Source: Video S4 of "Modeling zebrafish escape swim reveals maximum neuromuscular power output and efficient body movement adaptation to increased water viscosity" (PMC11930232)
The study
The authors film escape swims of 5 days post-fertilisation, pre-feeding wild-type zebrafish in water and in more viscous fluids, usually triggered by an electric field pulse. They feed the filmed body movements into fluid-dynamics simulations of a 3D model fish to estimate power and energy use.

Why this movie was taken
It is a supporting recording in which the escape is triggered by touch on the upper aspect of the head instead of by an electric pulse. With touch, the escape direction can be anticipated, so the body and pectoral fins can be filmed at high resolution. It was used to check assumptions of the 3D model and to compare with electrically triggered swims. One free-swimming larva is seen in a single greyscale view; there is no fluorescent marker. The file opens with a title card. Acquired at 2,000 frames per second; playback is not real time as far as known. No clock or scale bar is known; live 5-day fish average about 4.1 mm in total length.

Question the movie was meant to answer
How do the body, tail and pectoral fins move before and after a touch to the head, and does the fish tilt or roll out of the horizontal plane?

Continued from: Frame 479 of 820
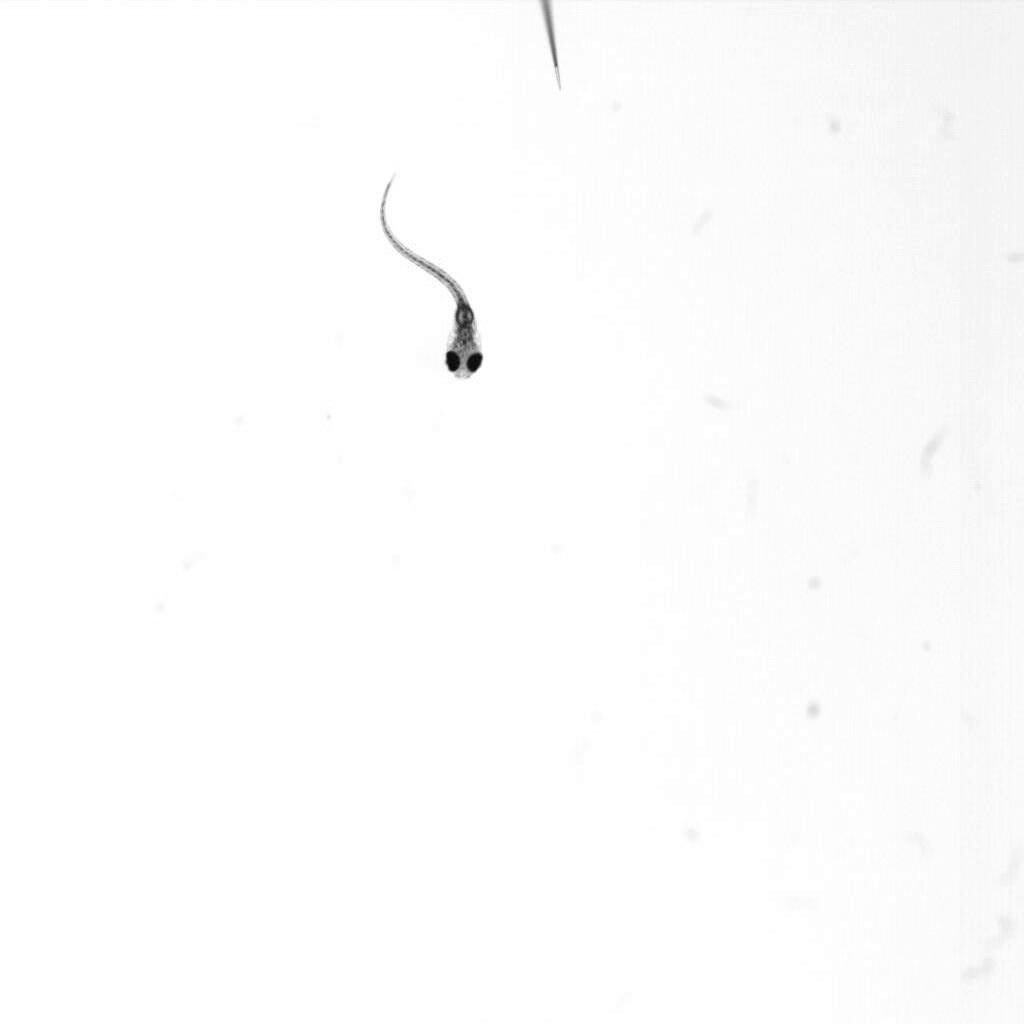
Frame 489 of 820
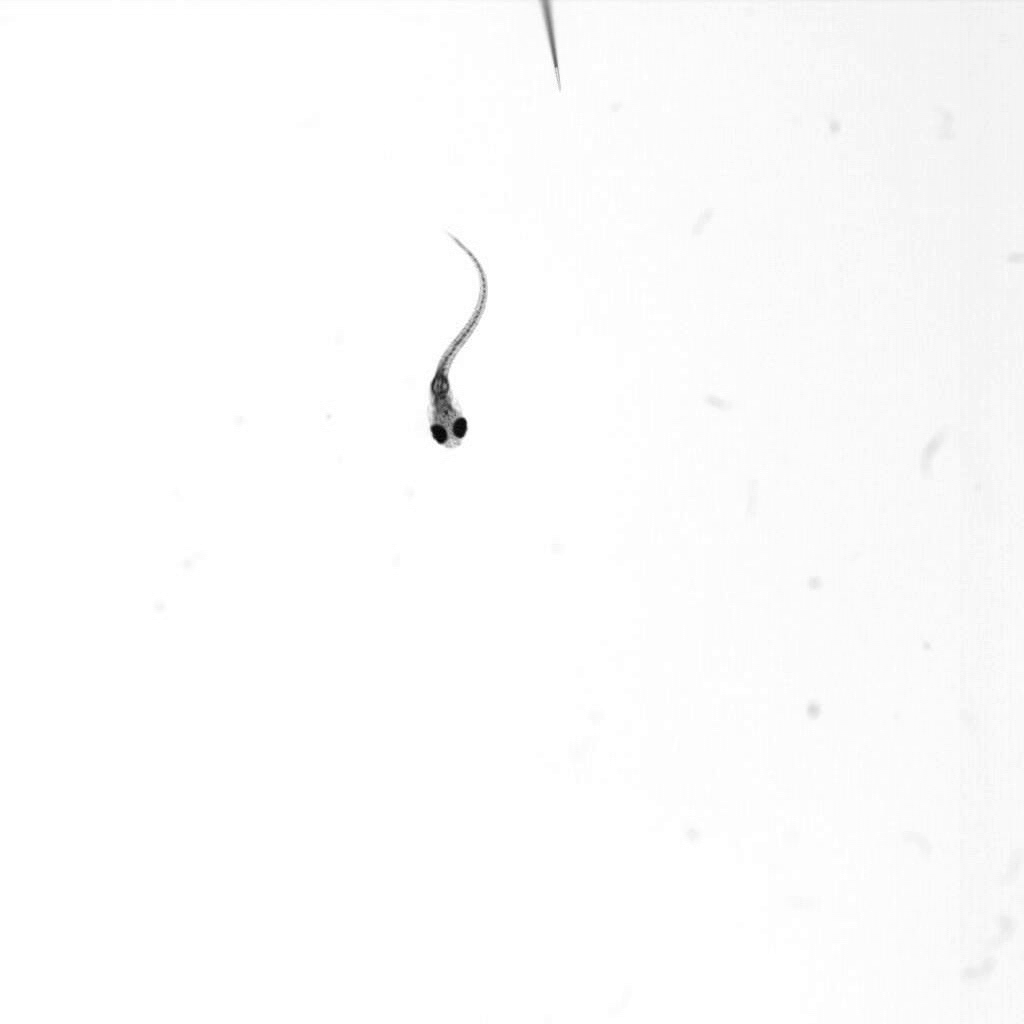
The larva has moved from turning to propulsion, completing another side-to-side stroke while its course stays away from the probe. The bend that was forming behind the swim bladder, on the counter-bend side, grew into a C along the trunk and then moved tailward. By the end, an opposite bend was starting behind the swim bladder, making an S that nearly mirrors the previous one.

The head reversed about 8.5 ms after its previous reversal, at 0.625 ms per frame, which corresponds to roughly 60 Hz. This is more than twice the earlier slow-swim rate and fits recruitment of fast motor neurons and fast muscle, though neither is seen directly. The swing that just ended spanned about 110°, less than the 135–220° of the opening turns. The head finished it with about 30° of yaw and has since swung back about 50°, without yet stopping. The swim bladder advanced about 0.3 body lengths.

The pectoral fins still appear folded. Both eyes stay similarly exposed and the trunk pigment keeps one midline row, so there is no marked roll.

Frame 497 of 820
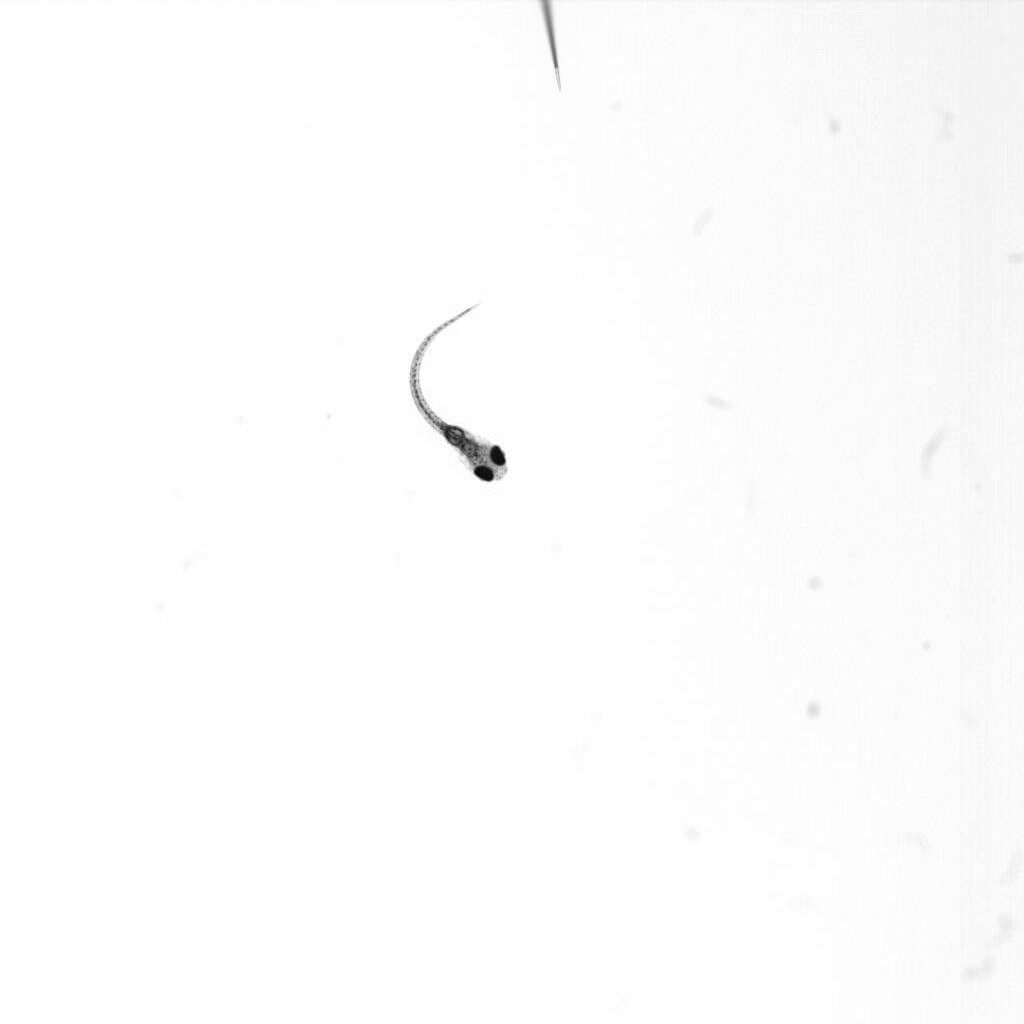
The larva is into its next half-beat, with drive back on the side that made the first C-bend. Contraction just behind the swim bladder deepened while the tail end still held the previous bend. That old bend then ran off the tail, leaving a single C centred in the mid-trunk, as expected if spinal circuits keep alternating sides with a head-to-tail delay.

The stroke was uneven: the head yawed about 35° in the first 2.5 ms, at 0.625 ms per frame, gained only about 7° more, and by the end had just begun to swing back. The whole swing was about 90° and lasted about 7.5 ms, the fastest half-beat so far. The swim bladder also moved faster early, travelling about 0.2 body lengths in all, although body rotation contributes. It still moved mainly away from the probe while the head pointed well off that course, so much of this yaw is probably recoil rather than steering.

Both eyes remain similarly exposed, the trunk pigment stays in one row and no pectoral fin clearly projects, so no marked roll is visible.

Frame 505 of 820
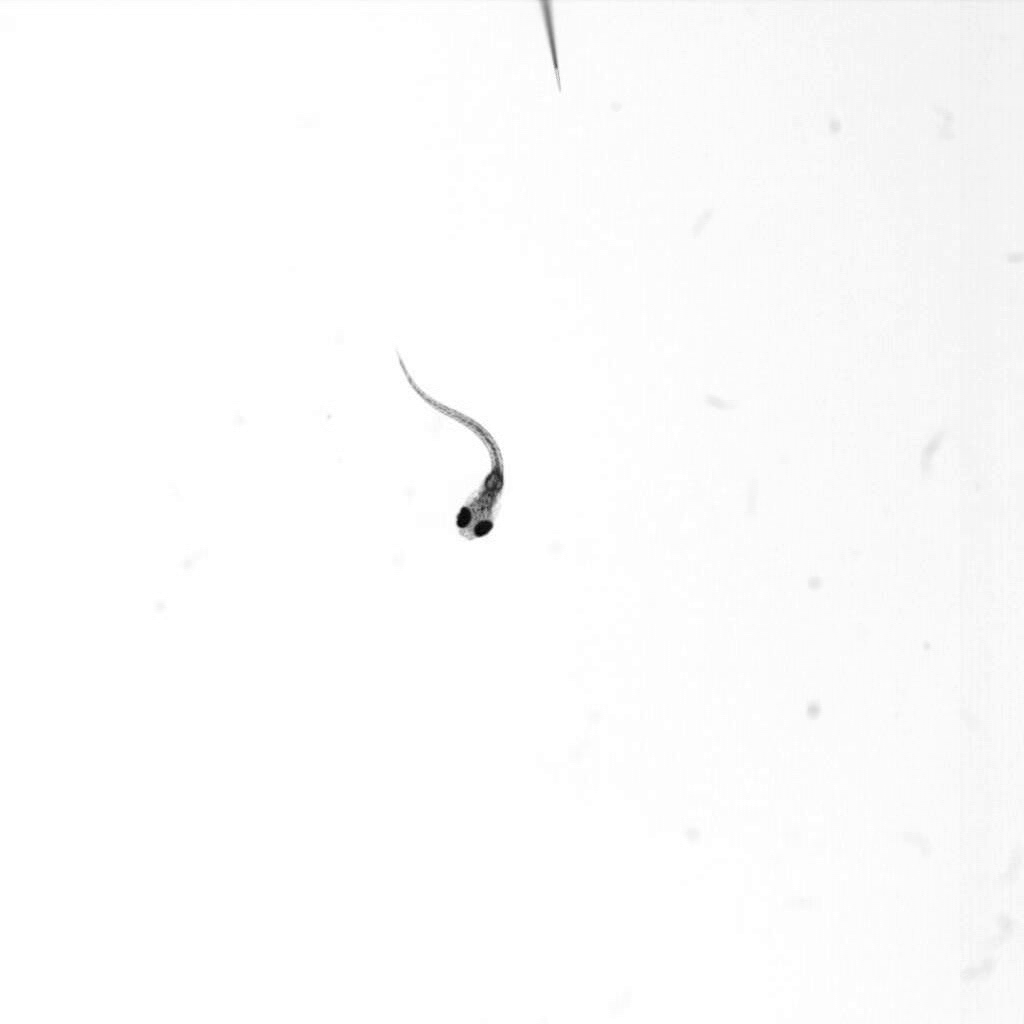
The larva is handing drive back to the counter-bend side, and its large head swings suggest a continuing alternating rhythm rather than a new turn. A bend formed just behind the swim bladder and deepened along the anterior trunk, while the C made by the other side moved tailward and shrank to the tail end, leaving an S. Anterior muscle thus reverses before the tail finishes, as expected from spinal alternation with a head-to-tail delay.

The head yawed about 80° back in roughly 5 ms, at 0.625 ms per frame, and is still turning, so this swing will at least approach the previous 90°; that strengthens the recoil interpretation. The tail tip swept about 0.4 body lengths, fastest at first, and the swim bladder advanced steadily about 0.25 body lengths, still away from the probe.

Both eyes stay similarly exposed, the trunk pigment keeps one midline row and no pectoral fin clearly projects, so no marked roll is visible despite the large yaw.

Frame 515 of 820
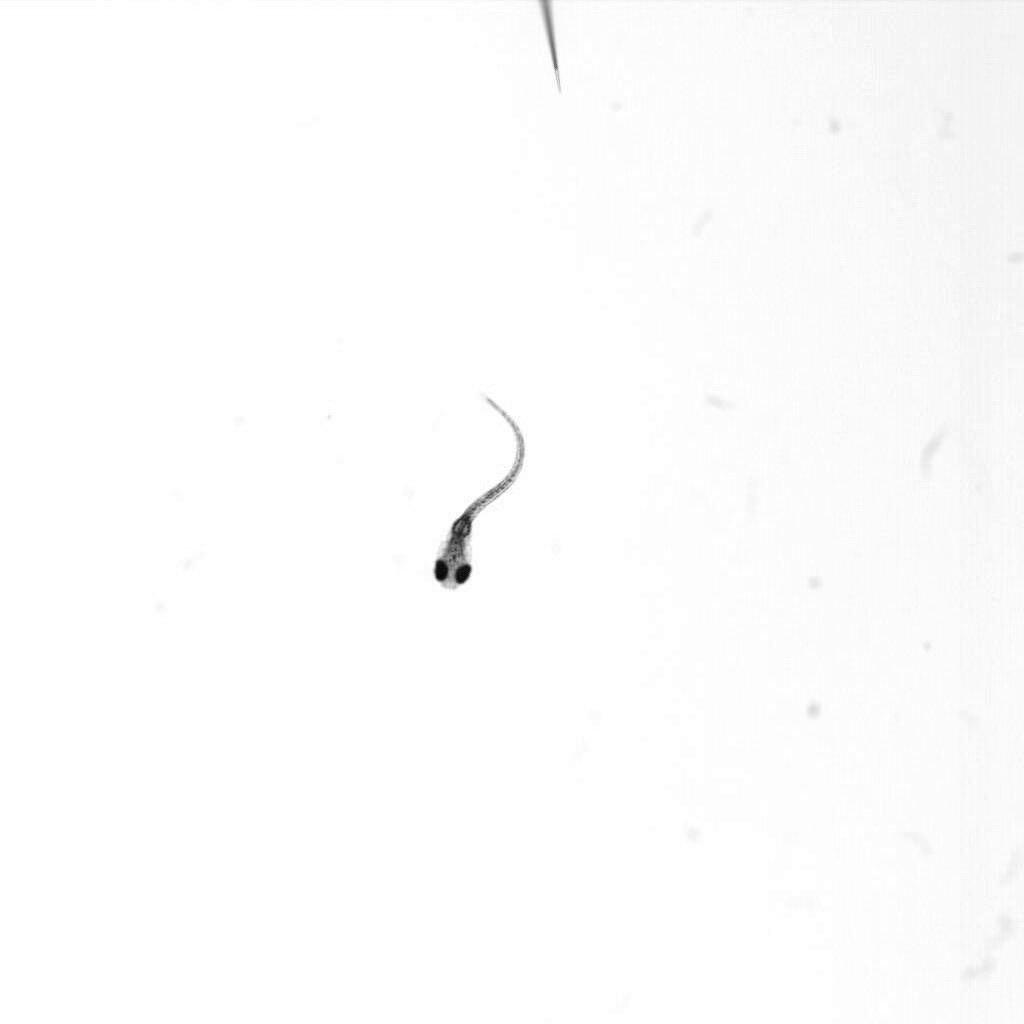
The larva completes another half-beat at an unchanged rhythm, although the new head swing is turning more slowly, perhaps the first sign that the escape drive is easing. Contraction on the counter-bend side first deepened into one C along the trunk, while the previous bend ran off the tail. The C then moved tailward, and a shallow opposite bend began behind the swim bladder, so muscle on the first C-bend side is probably taking over again.

The head yawed about 15° further into the bend, completing a swing of about 105° in 8.5 ms, at 0.625 ms per frame. It then swung back about 35° in 4 ms. Its fastest yaw on this return, about 13° per ms, is below the 17° or so per ms of the previous swing. The tail tip swept about 0.4 body lengths, slowing after the early part, and the swim bladder's advance of nearly 0.25 body lengths also slowed. Falling spinal drive could explain this, but so could an ordinary within-stroke lull.

The eyes remain evenly exposed, the trunk pigment stays in one row and no pectoral fin clearly projects, so no marked roll is visible.

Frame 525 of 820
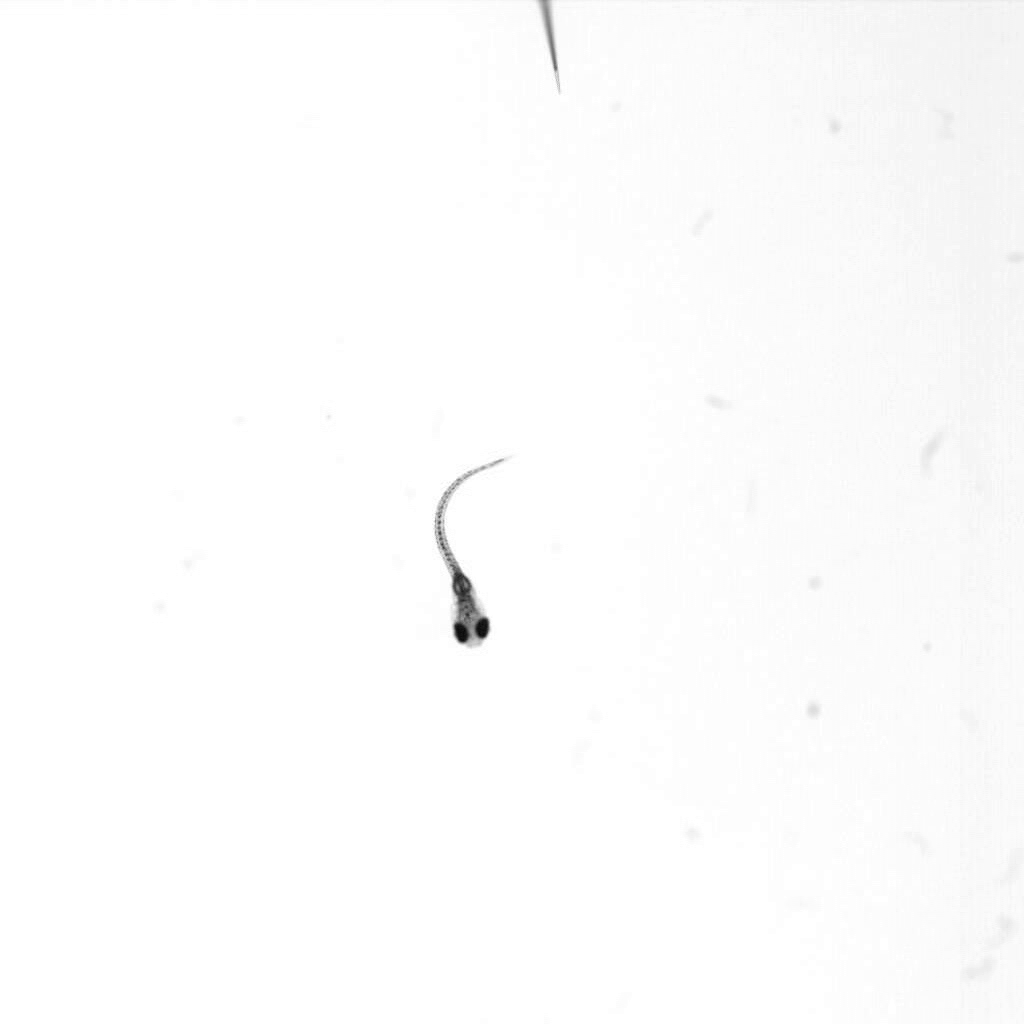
The larva continues alternating at the same pace, but the head swing has become smaller. Contraction on the first C-bend side deepened behind the swim bladder and spread into one C, while the old bend ran off the tail. The C then shifted tailward and a slight opposite bend appeared near the bladder, so counter-bend-side drive is probably returning.

The head yawed about 40° further in nearly 4 ms, at 0.625 ms per frame, paused at its turning point, then swung back about 20°. The full swing was about 75°, against about 105° before, while successive head reversals were still about 8 ms apart. The rhythm is thus holding while the yaw shrinks. Weaker drive to the same alternating circuit could cause this, but recoil also depends on how fast the fish is already moving, so easing drive is not proven.

The swim bladder advanced about 0.27 body lengths, mostly during the early tail sweep, still away from the probe. Both eyes stay evenly exposed, the trunk pigment keeps one row and the pectoral fins seem folded, so no marked roll is visible.

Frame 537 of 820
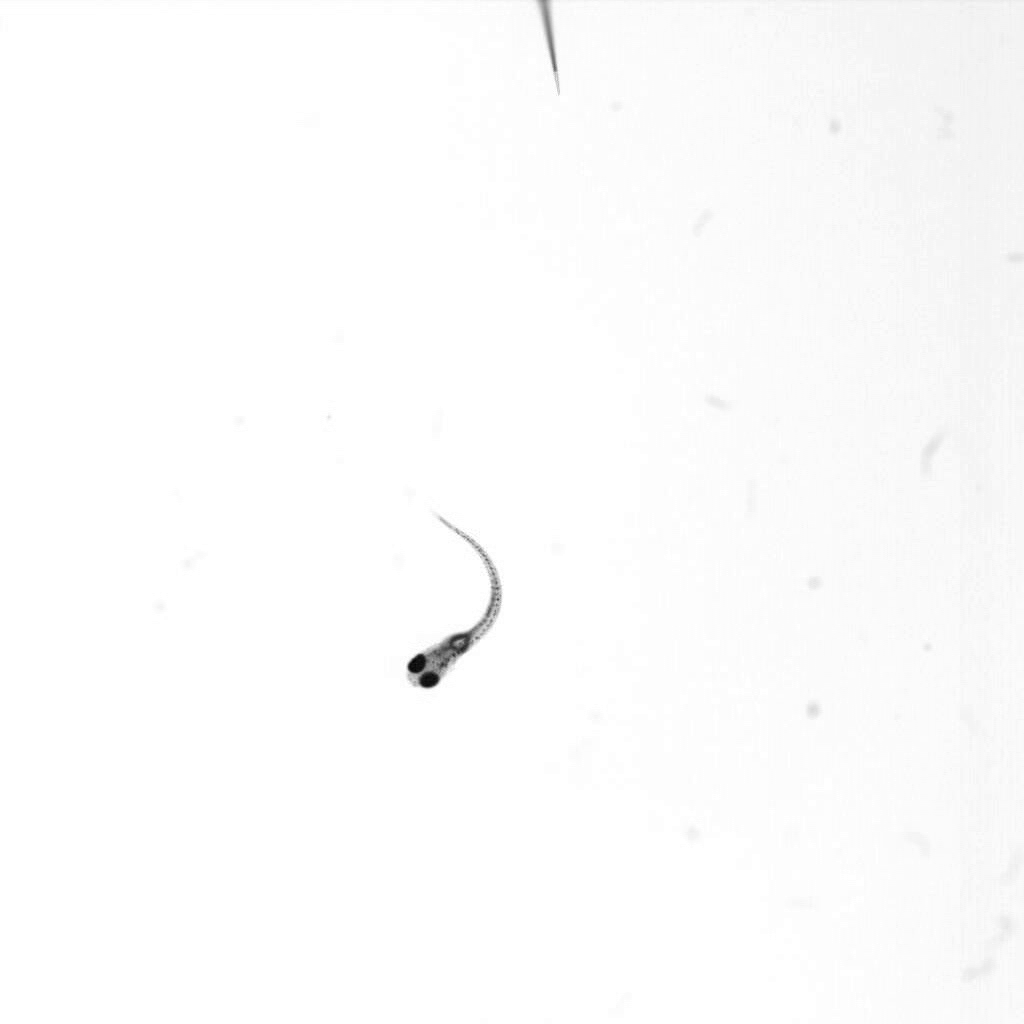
The larva completes another half-beat, and this one is slightly longer than those before, the first hint that its rhythm is easing. Contraction on the counter-bend side, only hinted at before, formed a clear bend behind the swim bladder. The body became an S as the old bend ran off the tail, then a single C along the trunk. The head-to-tail order is therefore intact: spinal alternation is probably slowing, not breaking down.

The head yawed about 65° in less than 7 ms, at 0.625 ms per frame, and has just reached its turning point. The whole swing was about 85° and lasted about 9 ms, against about 8 ms before. Fewer or later-firing fast motor neurons could explain this, but neither is visible.

The swim bladder advanced about 0.25 body lengths, at roughly half speed toward the end, as the tail's main sweep ended. The larva thus still depends on each tail stroke for thrust.

Balance may be starting to change: the eye gap narrows by about a tenth and, in the last frames, the trunk's midline pigment begins to split into two rows, as a small roll would produce. No pectoral fin clearly projects.

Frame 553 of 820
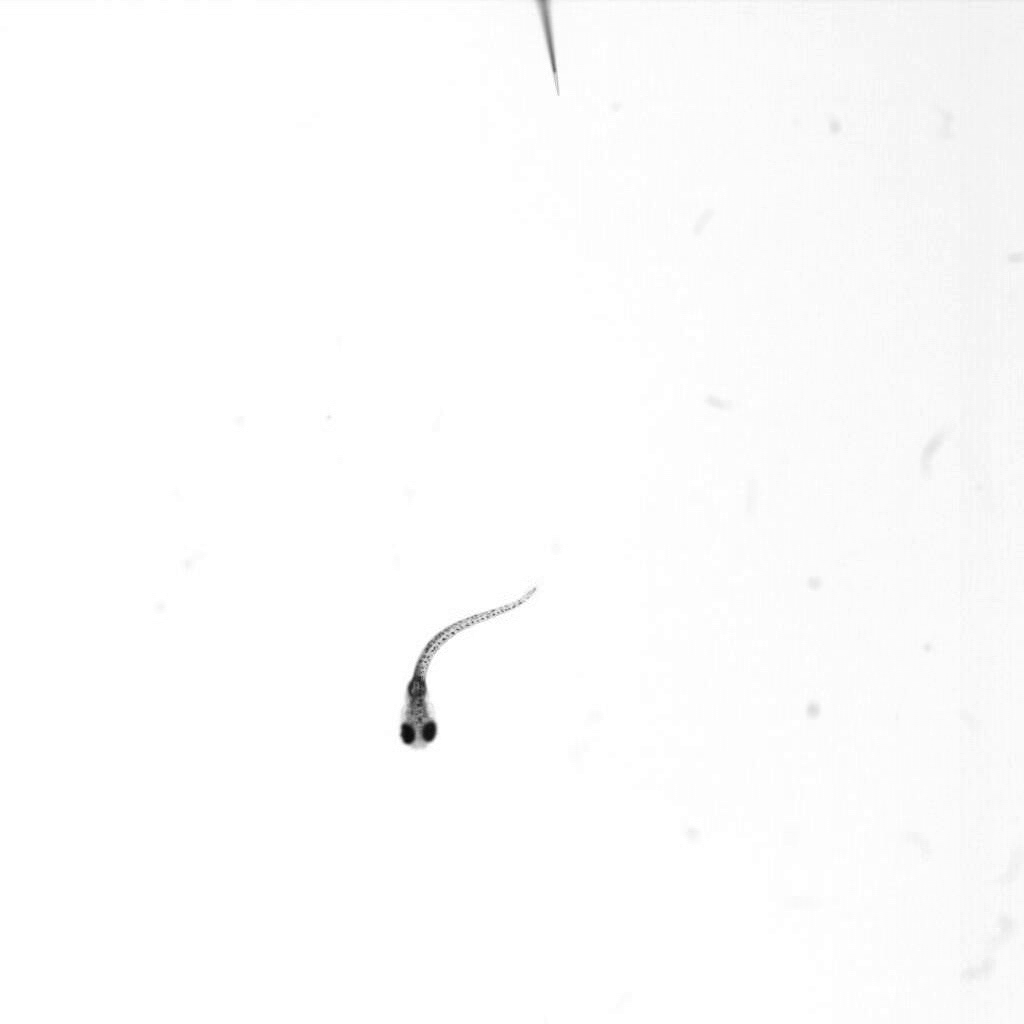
The larva hands drive back to the side that made the first C-bend, and this half-beat is slower still. Contraction behind the swim bladder put a new bend against the old counter-bend-side one, making an S. The old bend then ran toward the tail end, where only a slight trace remains, leaving a broad bend along the anterior trunk. The head-to-tail order still holds.

The head swung about 60° over roughly 11 ms, at 0.625 ms per frame, and is only now at its turning point. The tail tip covered about half a body length, but more slowly than in earlier strokes. The swim bladder advanced about 0.27 body lengths, slowing toward the end. Rhythm and yaw are thus falling together. Fading drive to fast muscle would fit all of this, with drag then slowing the body; muscle fatigue cannot be excluded.

The trunk now shows two separate pigment rows throughout, and looks broader than in the fast strokes, so it has probably rolled somewhat. The eye gap returns almost to normal by the end, which suggests a trunk twisted relative to the head. No pectoral fin clearly projects.

